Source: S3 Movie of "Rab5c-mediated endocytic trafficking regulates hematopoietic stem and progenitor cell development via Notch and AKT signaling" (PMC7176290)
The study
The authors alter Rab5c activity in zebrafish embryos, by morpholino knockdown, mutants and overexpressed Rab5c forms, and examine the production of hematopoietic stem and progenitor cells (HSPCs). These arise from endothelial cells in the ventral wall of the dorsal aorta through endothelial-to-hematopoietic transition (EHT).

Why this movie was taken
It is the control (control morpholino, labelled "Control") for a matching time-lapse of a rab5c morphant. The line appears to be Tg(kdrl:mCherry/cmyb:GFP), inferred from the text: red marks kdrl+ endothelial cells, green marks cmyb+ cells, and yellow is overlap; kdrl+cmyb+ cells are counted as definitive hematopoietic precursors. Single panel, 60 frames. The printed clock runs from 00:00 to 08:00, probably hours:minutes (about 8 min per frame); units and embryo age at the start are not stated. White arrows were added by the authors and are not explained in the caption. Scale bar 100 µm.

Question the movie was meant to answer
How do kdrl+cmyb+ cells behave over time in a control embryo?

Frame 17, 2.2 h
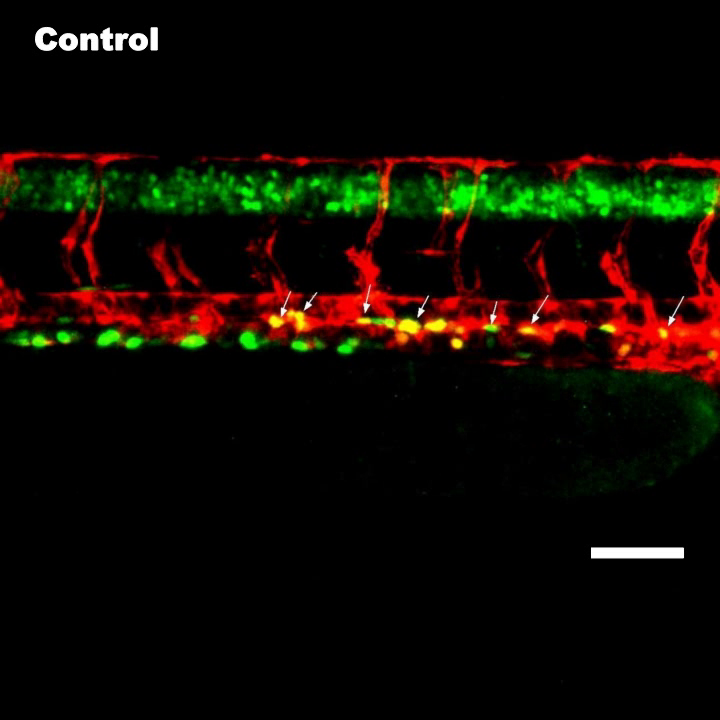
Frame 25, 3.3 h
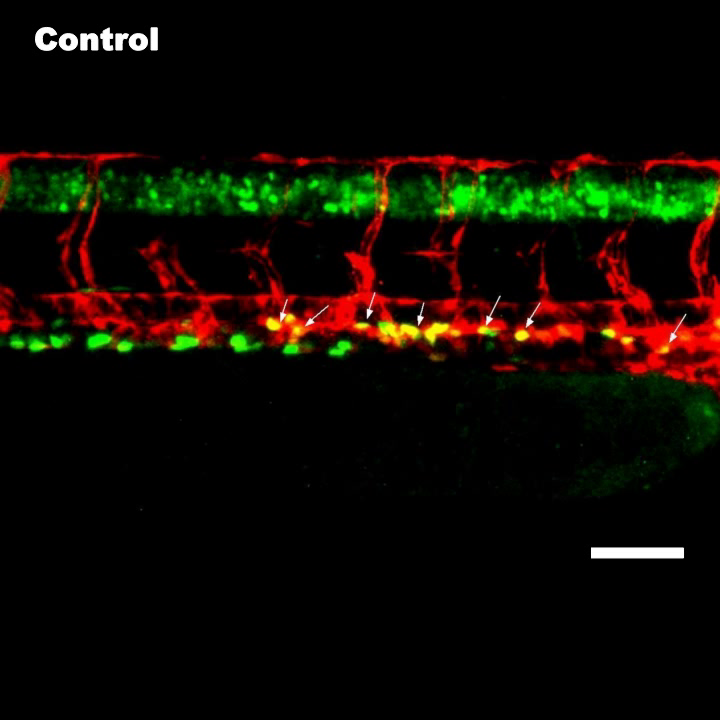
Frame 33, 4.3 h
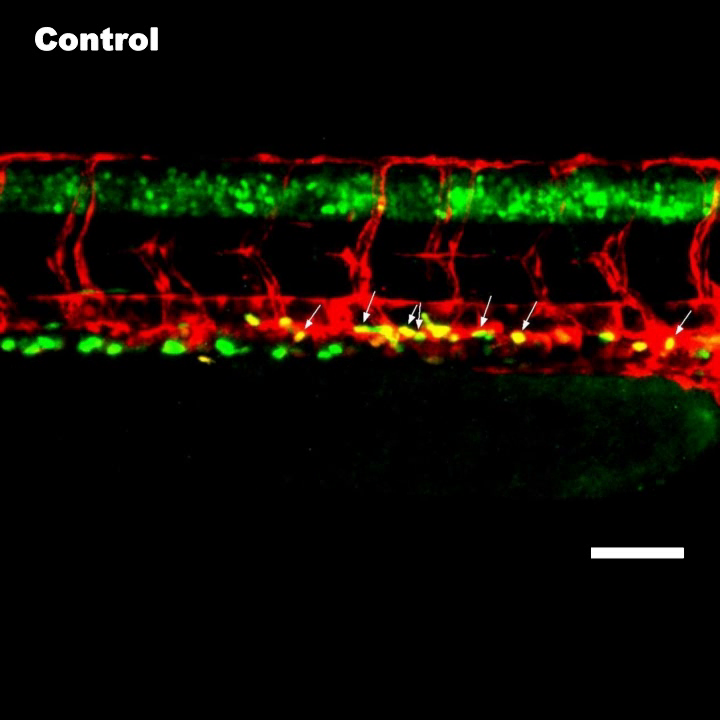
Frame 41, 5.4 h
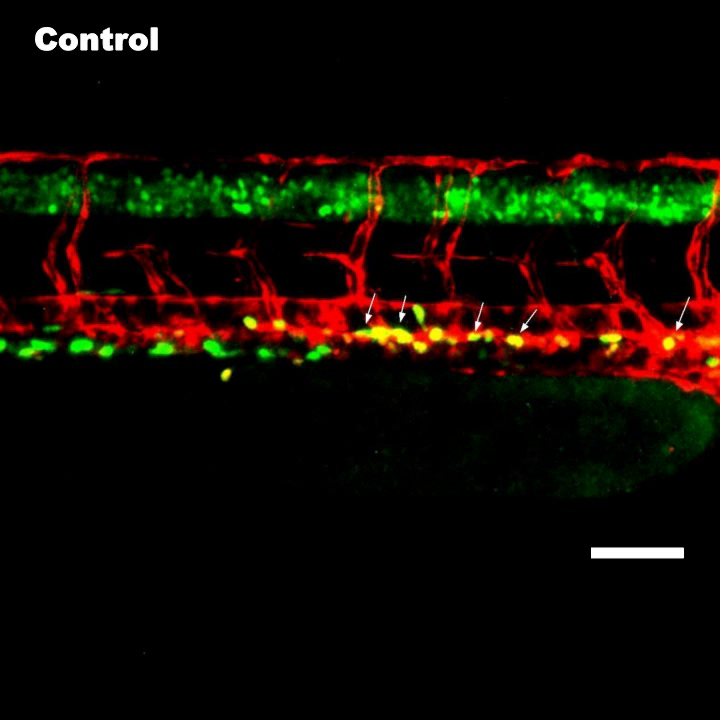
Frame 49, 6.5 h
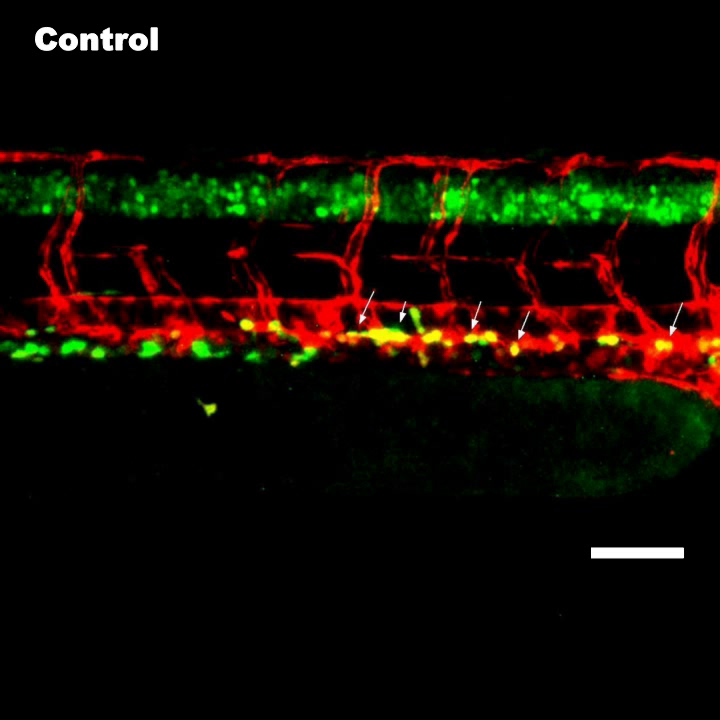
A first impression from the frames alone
The clearest 'exit' may be a dim GFP+ cell that was already below the pair. Seen: a dim GFP+ body lies below this part of the floor at about 2.2-3.4 h, and one lies directly below the pair at about 5.0-6.4 h. At 6.4 h it is nearly where the bright, mCherry-poor 'leaver' sits at 7.1 h. The earlier dim body seems to drift headward at about the rate of the GFP+ row. Inference: a trailing pronephric or other pre-existing GFP+ cell may have brightened or come into focus. The GFP+ strand linking it to the pair at 6.8 h still supports a real exit, so both readings remain open. This matters because the notes use this event as the best evidence for release, and it would also explain the cell's missing mCherry.

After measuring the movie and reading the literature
Departing blood precursor is probably not a bystander
A dim green cell does sit under the aortic floor for hours where a bright green cell later appears, but in this one event the bright cell appears just as a green cell vanishes from the floor above, so a real downward move fits better than brightening of the dim cell.

Blood stem cell precursors in zebrafish leave the aortic floor downward. The clearest departure in this control movie was questioned: a dim green cell already lay where the bright 'leaver' appears, so perhaps nothing left and the dim cell brightened. This is one event in one embryo, in a flat display movie; depth and identity could not be tested.

The dim cell is real: present in 35 of 35 frames from 2.0 to 6.6 h, one body and not two, ending 2 px from the leaver's place. It does not drift like the GFP+ row, which moves further headward and hardly down.

The brightening reading is weak because of what happens above. Between frames 51 and 53 the left floor cell vanishes for good, its window falling from 31 to 4, while green below rises from 8 to 26 (3.5 in frame 50). In frame 51 green already fills the gap while the dim body is still dim. In 2 of 2 dim bodies tracked, brightness never rose more than 1.33-fold in three frames; about 3-fold would be needed. Afterwards a dim spot is again resolved in 5 of 6 frames with light smoothing but 3 of 6 with more. That supports, but does not settle, a separate dim cell; it may be a trailing fragment.

Two results temper this. The green balance works in 2 of 3 events: tailward at frames 55-57 it holds, but at frames 13-14 a cell appears below a saturated cluster with no loss above. And one arrowed cell drops below the floor and climbs back, so going below is not proof of final release.

The missing mCherry needs no bystander. Floor red stays near 220 after the cell leaves, against 228 before, while the cell outside shows 26-45. Its 'yellow' was probably overlap with red vessel. Against this, red saturation at the site does fall after it leaves, so some mCherry in the cell is not excluded. The caution applies to this cell only: two other cells stay yellow below the floor. The paper's counts are not tested.

Committed view: a floor cell really moved down (about 85%). Whether it is hemogenic endothelium completing EHT (about 65%) or a crawling cmyb:GFP+ cell is inferred. The nearest paper already shows sub-aortic release with early protrusions and a last thin foot, and another shows cells lingering there. The source reports emergence in general and its arrow follows this cell. The check mostly clears the event; nothing new of weight remains.

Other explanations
(1) Dim cell brightened or came into focus, no exit: about 6%. For: same place within 2 px. Against: floor cell lost at that moment, gap fills first, no such brightening in 2 of 2 tracked dim bodies.
(2) Variant of exit, included in the 85%: the dim body is a protrusion of a floor cell into which the cell flowed (about 20% of all). For: it stays under the pair for 4.5 h, and EHT cells extend processes below the floor long before release; the later spot is not separate in every frame. Against: it looks a separate round body.
(3) Separate question, identity: a cmyb:GFP+ myeloid or earlier-released cell leaning on the floor, then crawling off (about 35%; hemogenic cell about 65%). For: red no higher than GFP+ row cells (medians 29-44); one arrowed cell goes below the floor and returns (frames 43-50). Against: a green body is at this floor site from the start.
(4) Left cell lost while an unrelated cell arrives: about 3%. Remaining about 6%: unresolved projection effects.

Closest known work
PMC6105311 (opened at passages), the nearest: zebrafish EHT cells extrude into the sub-aortic space, extend protrusions there long before exit, keep a thin foot to the floor, then crawl. Same: direction and a link to the floor. Differs: membrane markers, 3D, no GFP+ bystander under the exit site. PMC11136496 (opened at passages): hematopoietic cells stay in the sub-aortic space, some close to the floor; offers an identity for the dim body, with other reporters. PMC9524573 (not opened; abstract): macrophages contact nascent stem cells, untested here. PMC7176290 (source, passages opened). Left as new: nothing beyond one unexplained dim neighbour.

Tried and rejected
Embryo drift: under 1 px per frame, too small for a move of about 20 px. Repeated or spliced frames: frame differences 1.5-2.4 throughout, no sign. Arrow overlay: masked. Green jump in the right window at frames 44-46: a neighbouring floor cell sliding in, (500,340) to (489,336). Red channel blind outside the floor: rejected; the tailward mover keeps red 152-164 and the yolk cell 137-190. Green balance as a decisive test: rejected, 2 of 3 events. Yellow-as-overlap for all cells: rejected, since the frame 14-19 cell and the frame 46-47 cell stay yellow below the floor. Brief GFP+ bodies below this floor at frames 5-8 show cells can pass here; not pursued.

